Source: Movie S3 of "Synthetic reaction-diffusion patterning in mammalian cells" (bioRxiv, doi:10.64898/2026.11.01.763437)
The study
The authors engineer cultured human cells with synthetic signalling circuits designed for local activation and longer-range inhibition, and film confluent monolayers. In Circuit 1, BMP4 signalling switches on a BRE promoter that drives more BMP4 and also Activin; Activin signalling switches on Smad6, which inhibits BMP signalling. The parental line is AD-293 or U2OS; which one is used here is not stated.

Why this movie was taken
It is a higher-magnification comparison of two conditions. Left, "RD" (reaction-diffusion): full circuit under patterning conditions. Right, "Ctrl": Activin signalling blocked with saturating A83-01. Cells are held off with Noggin, which is washed out before filming; Palbociclib limits division. Only the BRE reporter is shown: H2B-fused mCherry, stabilised by TMP from the start of the assay (Reds colour map, darker red is brighter fluorescence). Each panel has its own colour scale, so absolute brightness cannot be compared between them. Each is a 300 × 300-pixel crop. Images every 1.5 h for 60 h; the file has more distinct frames than that, so some may be interpolated. Scale bar 100 µm.

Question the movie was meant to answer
How does BRE reporter activity change over time and space in each condition, and do the two differ?

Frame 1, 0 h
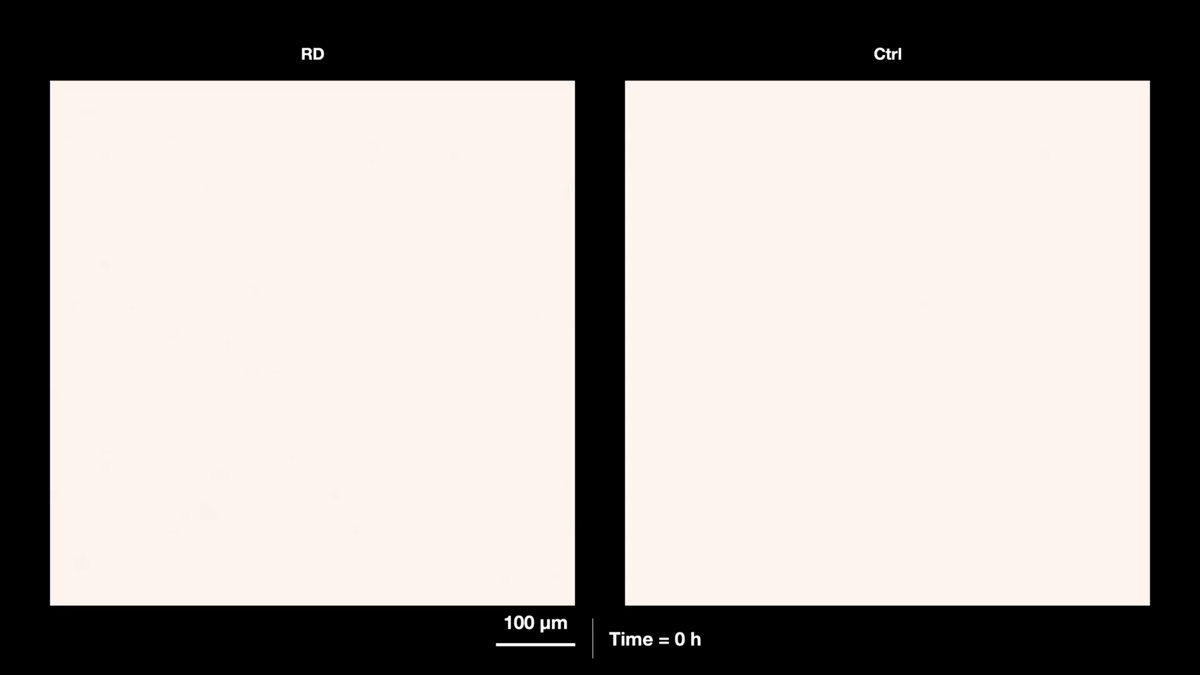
Each panel is a confluent sheet of engineered human cells that can talk to one another through two secreted ligands. BMP4 binds its receptors and, as known from other work, drives SMAD1/5 to the BRE promoter, which here produces more BMP4, so a cell that turns on pushes itself and its neighbours further on. The same promoter makes Activin, whose signalling induces Smad6, an intracellular brake on BMP signalling. If Activin acts over a longer range than BMP4, active cells should suppress more distant ones. In Ctrl, A83-01 blocks the Activin receptor kinases, leaving the self-activation loop without this brake. The comparison asks whether that inhibition changes where and when BRE activity spreads.

At 0 h both sheets are essentially dark in the reporter, with only barely perceptible nucleus-sized spots in RD, too faint to call active cells. The cells are there, but only H2B-mCherry is shown, so a silent cell is invisible. This fits a circuit held off by Noggin, which sequesters BMP ligand. It is not proof of zero promoter activity, since reporter made before TMP was probably degraded. From now on the stabilised nuclear protein should accumulate, so brightness will record accumulated BRE output and report any later shut-off poorly.

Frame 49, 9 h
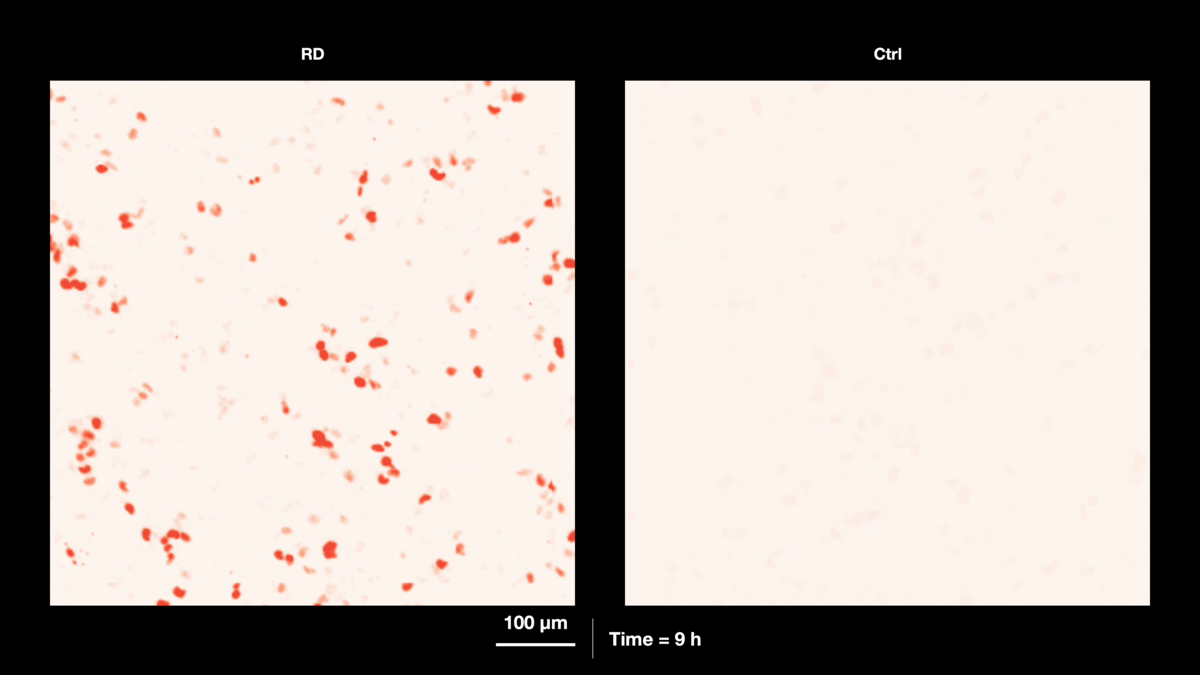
In RD, a scattered minority of cells switches on the BRE promoter once Noggin is gone, and the surrounding cells stay dim or silent. Nuclear H2B-mCherry is barely detectable for the first 3 h, then climbs steeply from about 4.5 h. That lag probably combines BMP4 build-up, transcription and mCherry maturation. Many of the brightest nuclei at 9 h were already among the first faint ones, so these cells started early, perhaps with higher circuit expression or leak. Dimmer nuclei later appear beside several of them, forming small clusters and chains; the strongest cells already have about twice as many strong neighbours within 40 µm as random placement would give. This fits short-range BMP4 activation, but sister cells sharing the same state or late responders would look similar. The silent gaps do not yet prove Activin–Smad6 inhibition.

In Ctrl, scattered nuclei become faintly visible between about 4.5 and 9 h. They differ in brightness at least as much as RD's and already lie in slight clumps and chains, so activation starts sporadically here too. The panel scales cannot be compared, but Movies S1 and S2, which share one fixed range, show Ctrl well below RD at this time, so its faintness is not only a display effect.

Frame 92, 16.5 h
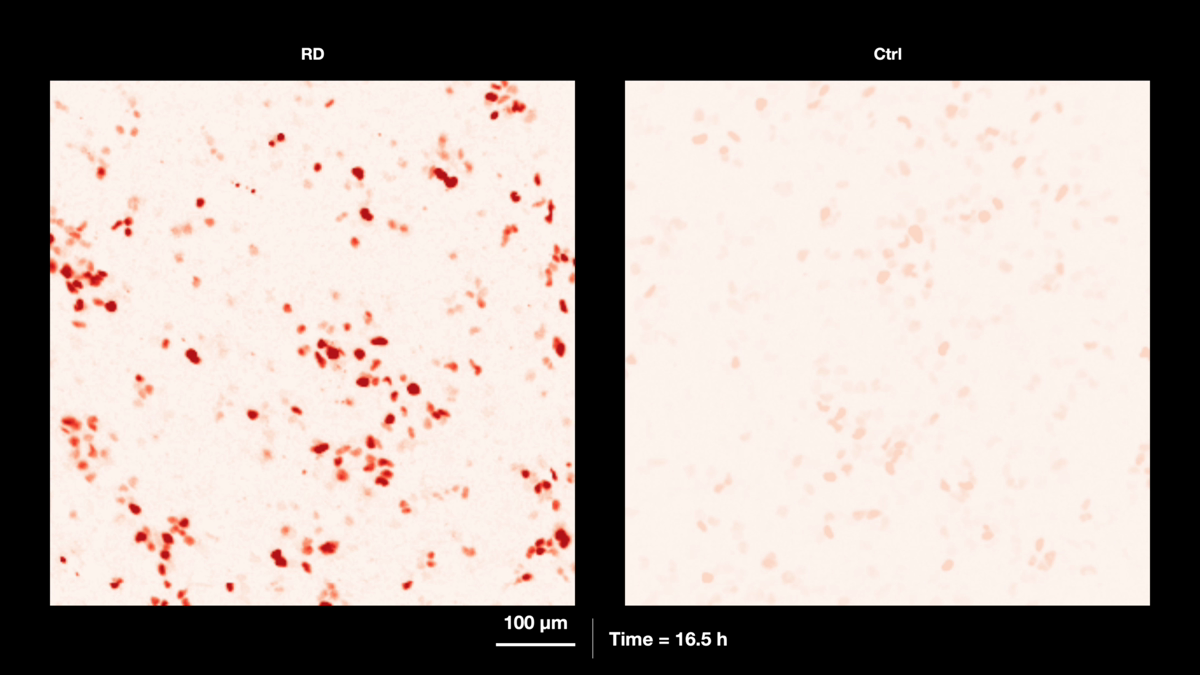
In RD, the early scattered starts grow into multicellular BRE-active patches. Between 9 and about 13.5 h the founder nuclei keep accumulating H2B-mCherry, while dimmer nuclei join around them, most clearly in the central groups and at the left edge. This strengthens the case for short-range BMP4 recruitment, although cell movement and late responders also contribute. A few isolated cells turn on strongly between patches, but most of the intervening sheet stays dim, as expected if Activin-induced Smad6 is beginning to restrain it. Limited BMP4 spread alone could look the same.

The brightest RD nuclei seem to change little after 13.5 h, but here the display flattens the strongest ones; the same field at a fixed range in Movie S1 shows them still brightening. One group near the left edge becomes paler while its summed reporter still rises. Dim recruits and residual division sharing H2B-mCherry among more nuclei fit this better than reporter loss or focus drift.

In Ctrl, fainter nuclei rise steadily across most of the sheet, in clusters looser than RD's. Accumulation is still gaining pace, consistent with unbraked self-activation.

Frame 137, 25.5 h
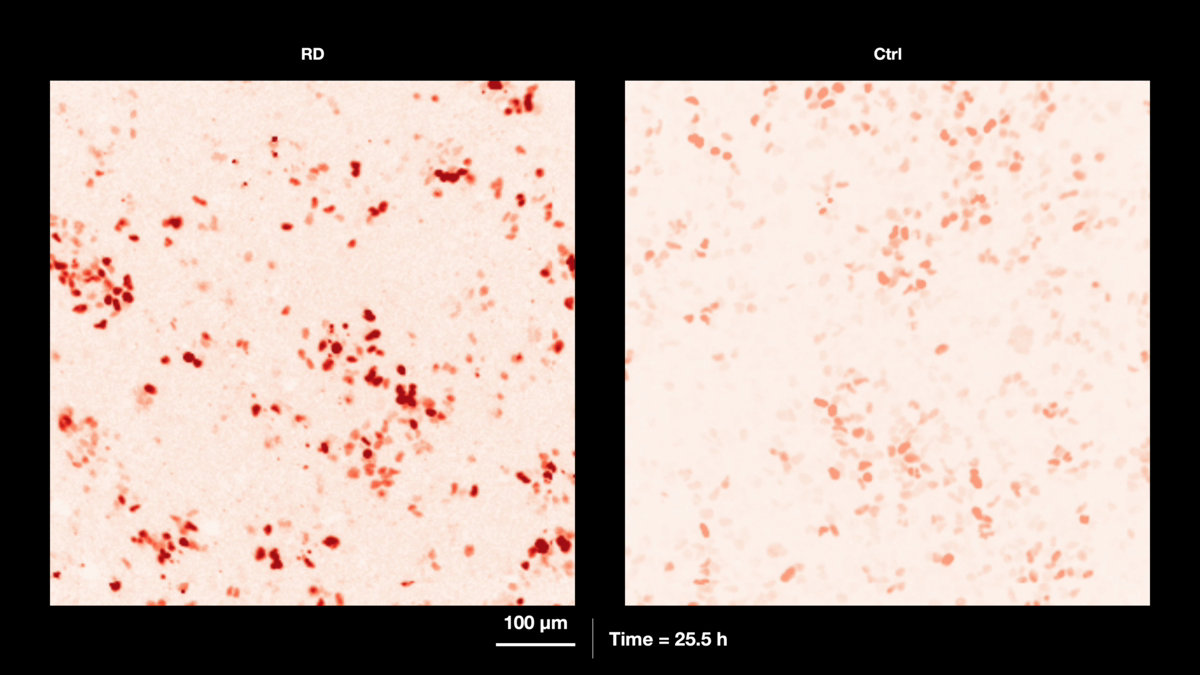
In RD, BRE-active patches largely stop spreading after about 21 h, which fits Activin-induced Smad6 now balancing BMP4 self-activation at their edges. The central patch gains most of its strong nuclei by then; only the group at the left edge clearly keeps recruiting, its strong nuclei roughly doubling between 16.5 and 25.5 h. The same groups otherwise persist while their nuclei shift and pack together, and the wide gaps gain only scattered dim cells. Limited BMP4 reach remains an alternative. The lower-left group and part of the lower central group grow paler, the first sign that some groups regress. Smad6 could cut new synthesis, but losing stabilised H2B-mCherry also requires dilution, turnover or nuclei leaving focus. Small, bright, fragment-like spots appear beside some strong nuclei, possibly from dying cells. The rising RD haze makes dim cells harder to judge.

In Ctrl, cells accumulate reporter continuously and more nuclei become visible, with no plateau, as expected without the Activin brake. Their brightest nuclei form loose clusters around earlier faint ones: local activation or inherited differences can produce clustering without Activin signalling. Dimmer active cells nevertheless fill much of the space between.

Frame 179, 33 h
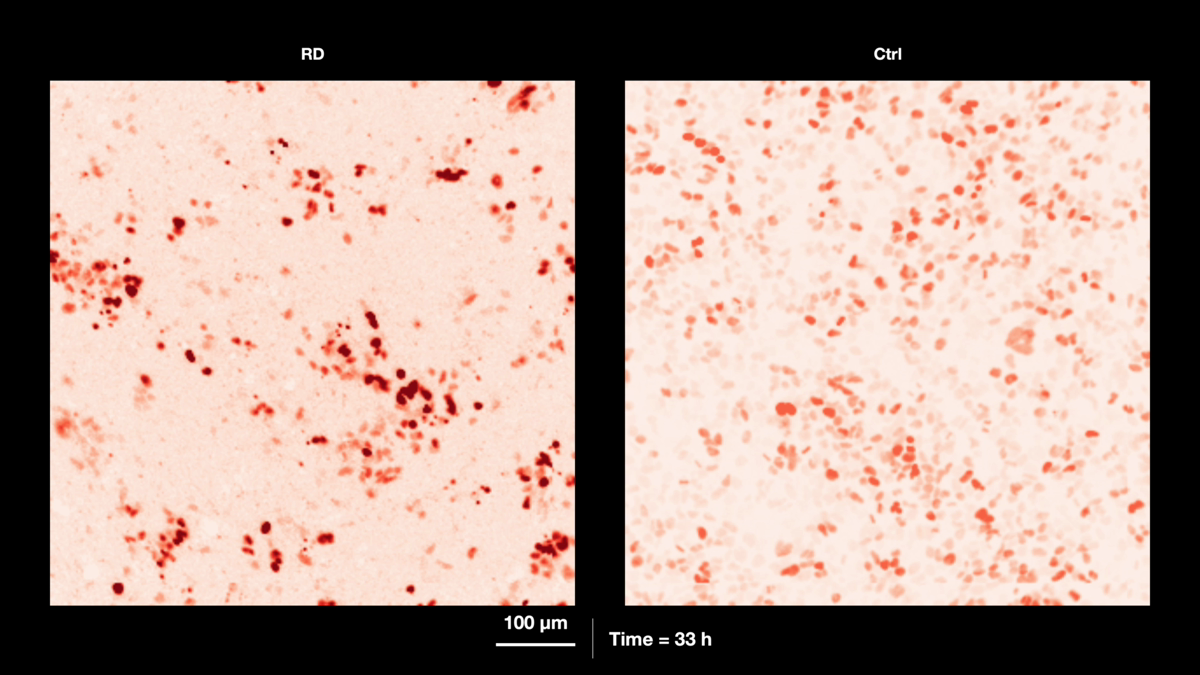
In RD, the active patches mostly keep their territory, but activation continues inside the central one. Its nuclei gather into a chain and go on accumulating H2B-mCherry. Rising haze and flattening of the strongest nuclei hide how much, but the same field at a fixed range in Movie S1 brightens here over this interval. Meanwhile a weak upper-central group becomes a compact cluster between 27 and 33 h, by local BMP4 recruitment, gathering of active cells, or both. The lower-left group keeps fading, so groups now diverge in fate, as they would if patches inhibit one another. The wide gaps stay sparse, as expected if Activin–Smad6 restrains cells there. A bright pair just left of the central patch gives way to several smaller, paler nuclei, suggesting residual division and dilution.

In Ctrl, BRE activity spreads through nearly the whole sheet. Existing nuclei brighten steadily while many dim ones emerge between them, so the brightest cells lose most of their clustering. The contrast with RD weakens limited BMP4 reach as the sole explanation for RD's gaps and supports Activin-dependent confinement, though differences in cell density or starting state remain possible.

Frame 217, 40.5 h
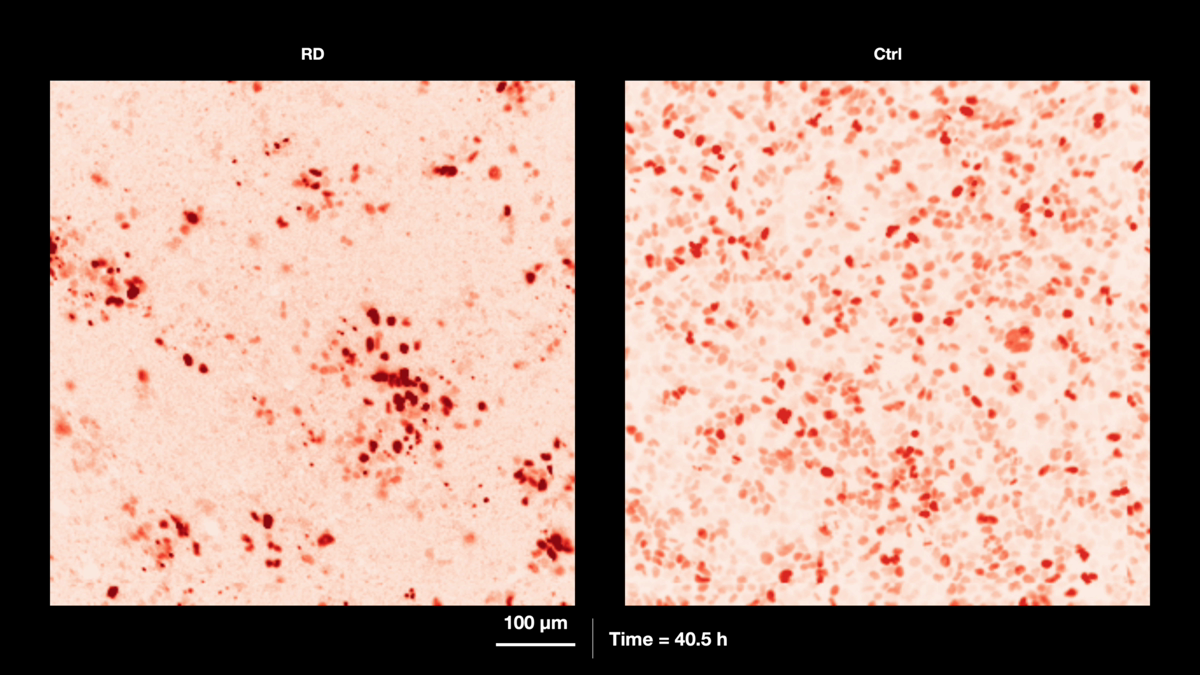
In RD, BRE activity becomes more concentrated: cells in the central patch keep activating while several other groups hold or slowly lose signal. The patch's chain becomes a broader, rounder cluster as nuclei at its upper and lower ends darken, mostly after 36 h, and its summed reporter rises by about a tenth. BMP4 is probably highest there and outcompetes Smad6, while cells moving inward also tighten the cluster. The small group just left of this patch turns pale and breaks into small spots, but the isolated strong pair farther left keeps its reporter. The upper-central cluster weakens only modestly, with pale nuclei and small spots around a few strong ones. Activin–Smad6 could have slowed synthesis in the losing groups, but losing stabilised H2B-mCherry also needs turnover, dilution, death or focus drift. The gaps stay sparse.

In Ctrl, cells throughout the sheet accumulate reporter at about the fastest rate so far, with no sign of a plateau. Formerly dim cells catch up and fill most spaces, and the strongest nuclei are now no more clustered than chance, so activation without Activin signalling spreads rather than settling into separate patches, though individual cells still differ in intensity.

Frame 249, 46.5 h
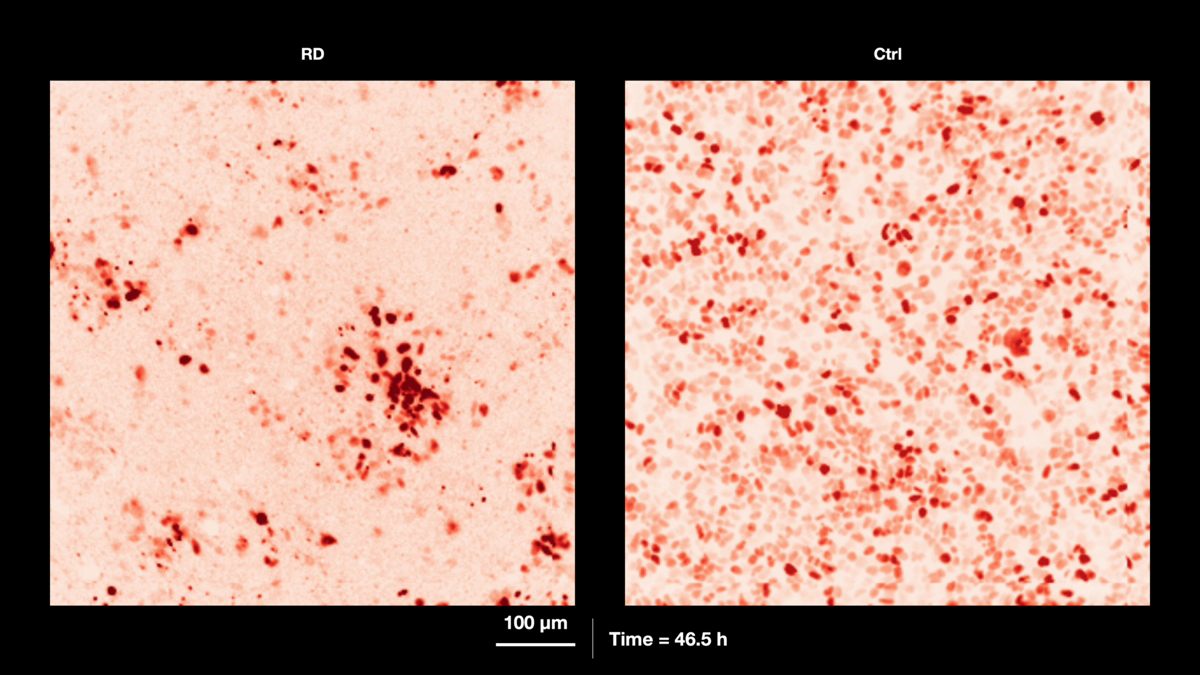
In RD, the central patch both keeps activating and draws together. Its summed reporter rises by roughly a fifth between 40.5 and 46.5 h and its strong nuclei increase from about 37 to 48, so cells there are still adding H2B-mCherry; movement alone could not do that. At the same time strong nuclei meet in a dense core, most clearly from 43.5 h, although the patch as a whole tightens only slightly. Crowding would raise local BMP4 and help the core outcompete Smad6, and paler nuclei around its lower and left margins are brightening too. The patch fills in more than it spreads outward. Elsewhere, the upper-central cluster keeps losing strong nuclei, and cells in the lower-central group and the upper group near the right edge weaken. Activin–Smad6 may have slowed their synthesis, but dilution, death or focus loss must still explain the missing stabilised reporter.

In Ctrl, cells across the sheet keep accumulating H2B-mCherry, and still more dim nuclei become visible. A few pale areas persist, perhaps from sparse or late-responding cells. One large lobed body, about 30 µm across and visible since about 25 h as a single smooth-edged unit, darkens and its central hollow closes. It could be a multinucleate cell or one giant nucleus.

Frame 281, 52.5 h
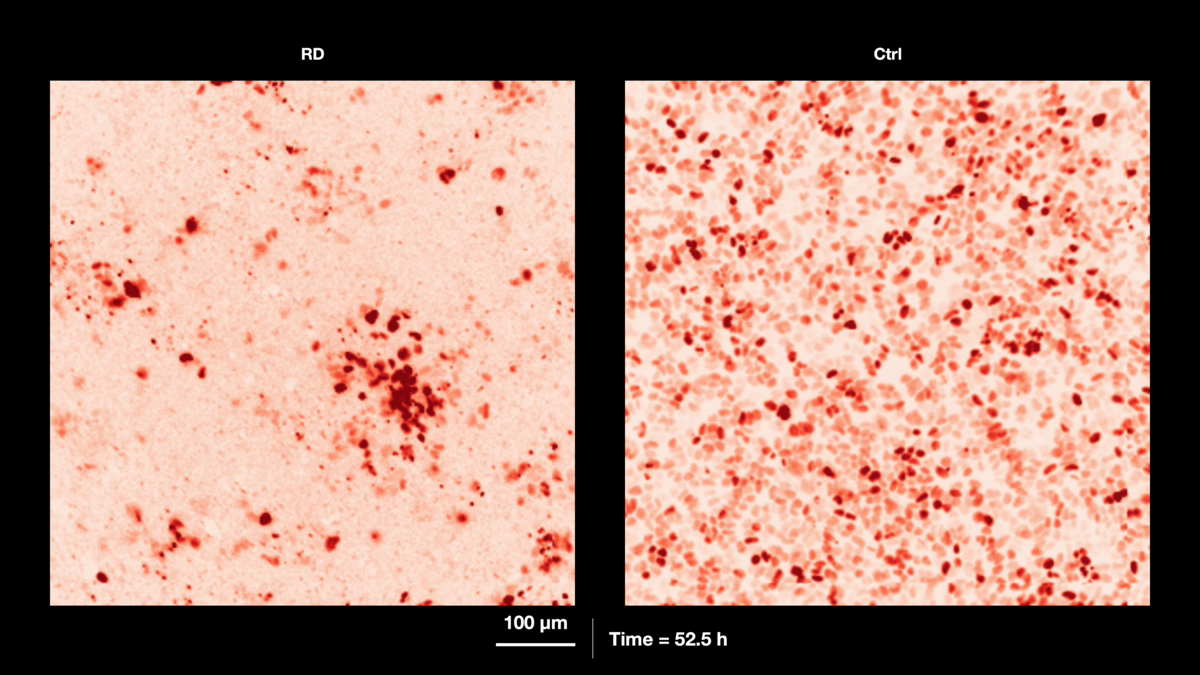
In RD, the central patch sustains itself while several other groups decline, so more of the sheet's strong activity now lies in one place. The core nuclei stay packed and intense, and several nuclei on its upper-left flank darken or move closer, filling the space between them and the core. Cells below the core rearrange and break into smaller spots, but their summed reporter does not fall, so the patch is not contracting. The upper group near the right edge weakens and breaks into paler nuclei and small spots, mostly after 48 h, while the lower one loosens with little net loss; the left-edge and upper-central groups also weaken slightly. Crowded BMP4 producers probably still overcome Smad6, while most small groups cannot. Death, dilution or focus loss would still be needed to remove stabilised reporter. The gaps remain sparse.

In Ctrl, cells across the sheet keep accumulating reporter, with more strong nuclei and paler ones filling spaces, though a few pale areas persist. The lobed body breaks into several blocks at 49.5 to 51 h, which then spread slightly, without losing reporter overall. A multinucleate cell separating, or one giant nucleus dividing or fragmenting, would each look like this.

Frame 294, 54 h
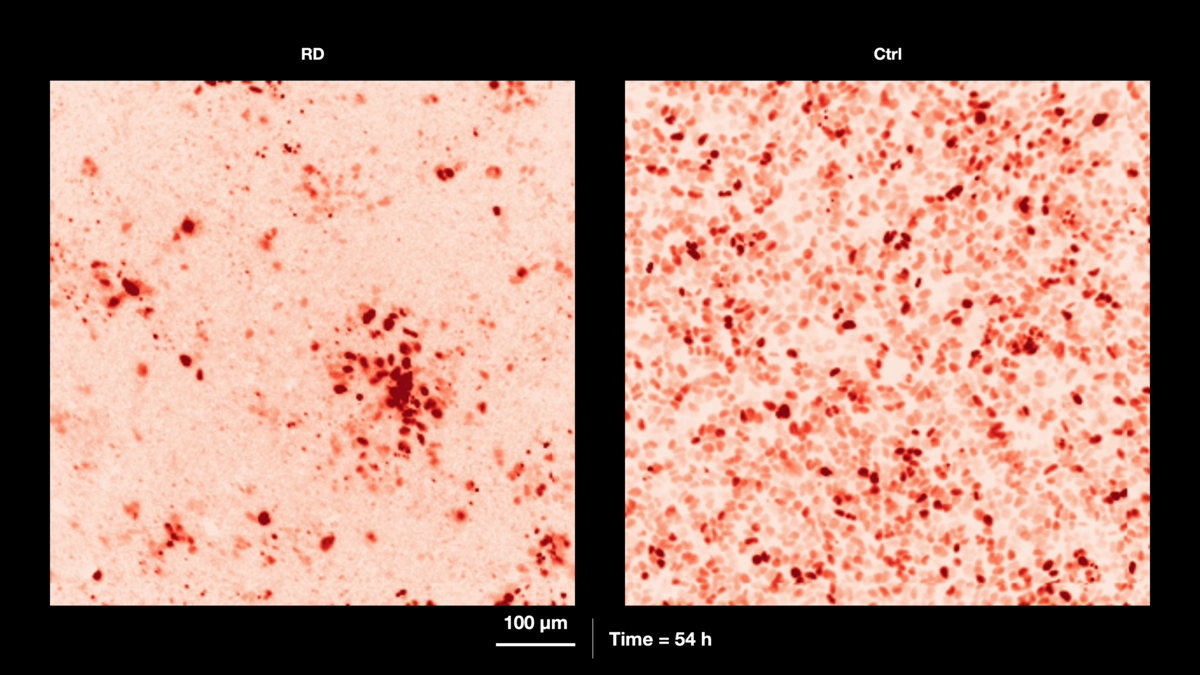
In RD, the cells of the central patch rearrange rather than recruit. The core stays intensely BRE-active, but nuclei along its lower and right flanks separate into discrete spots, and several distinct nuclei now stand below it. One sampling interval is short for new cells to build that much H2B-mCherry, and the patch's summed reporter is steady, so these are probably already active cells moving apart or coming into focus. The patch claims little new territory, and the gaps remain sparse, still consistent with Activin–Smad6 confinement. The lower-left group weakens slightly, while the two groups near the right edge persist as small nuclei and spots.

In Ctrl, cells remain active across the sheet and keep adding reporter, about 3% in this interval, a gain too small to see nucleus by nucleus but continuous with the earlier rise. It is somewhat slower than the fastest phase around 30–38 h. The pieces of the formerly lobed body draw together again, so its changing shape reflects shifting nuclear material more than changing BRE activity.

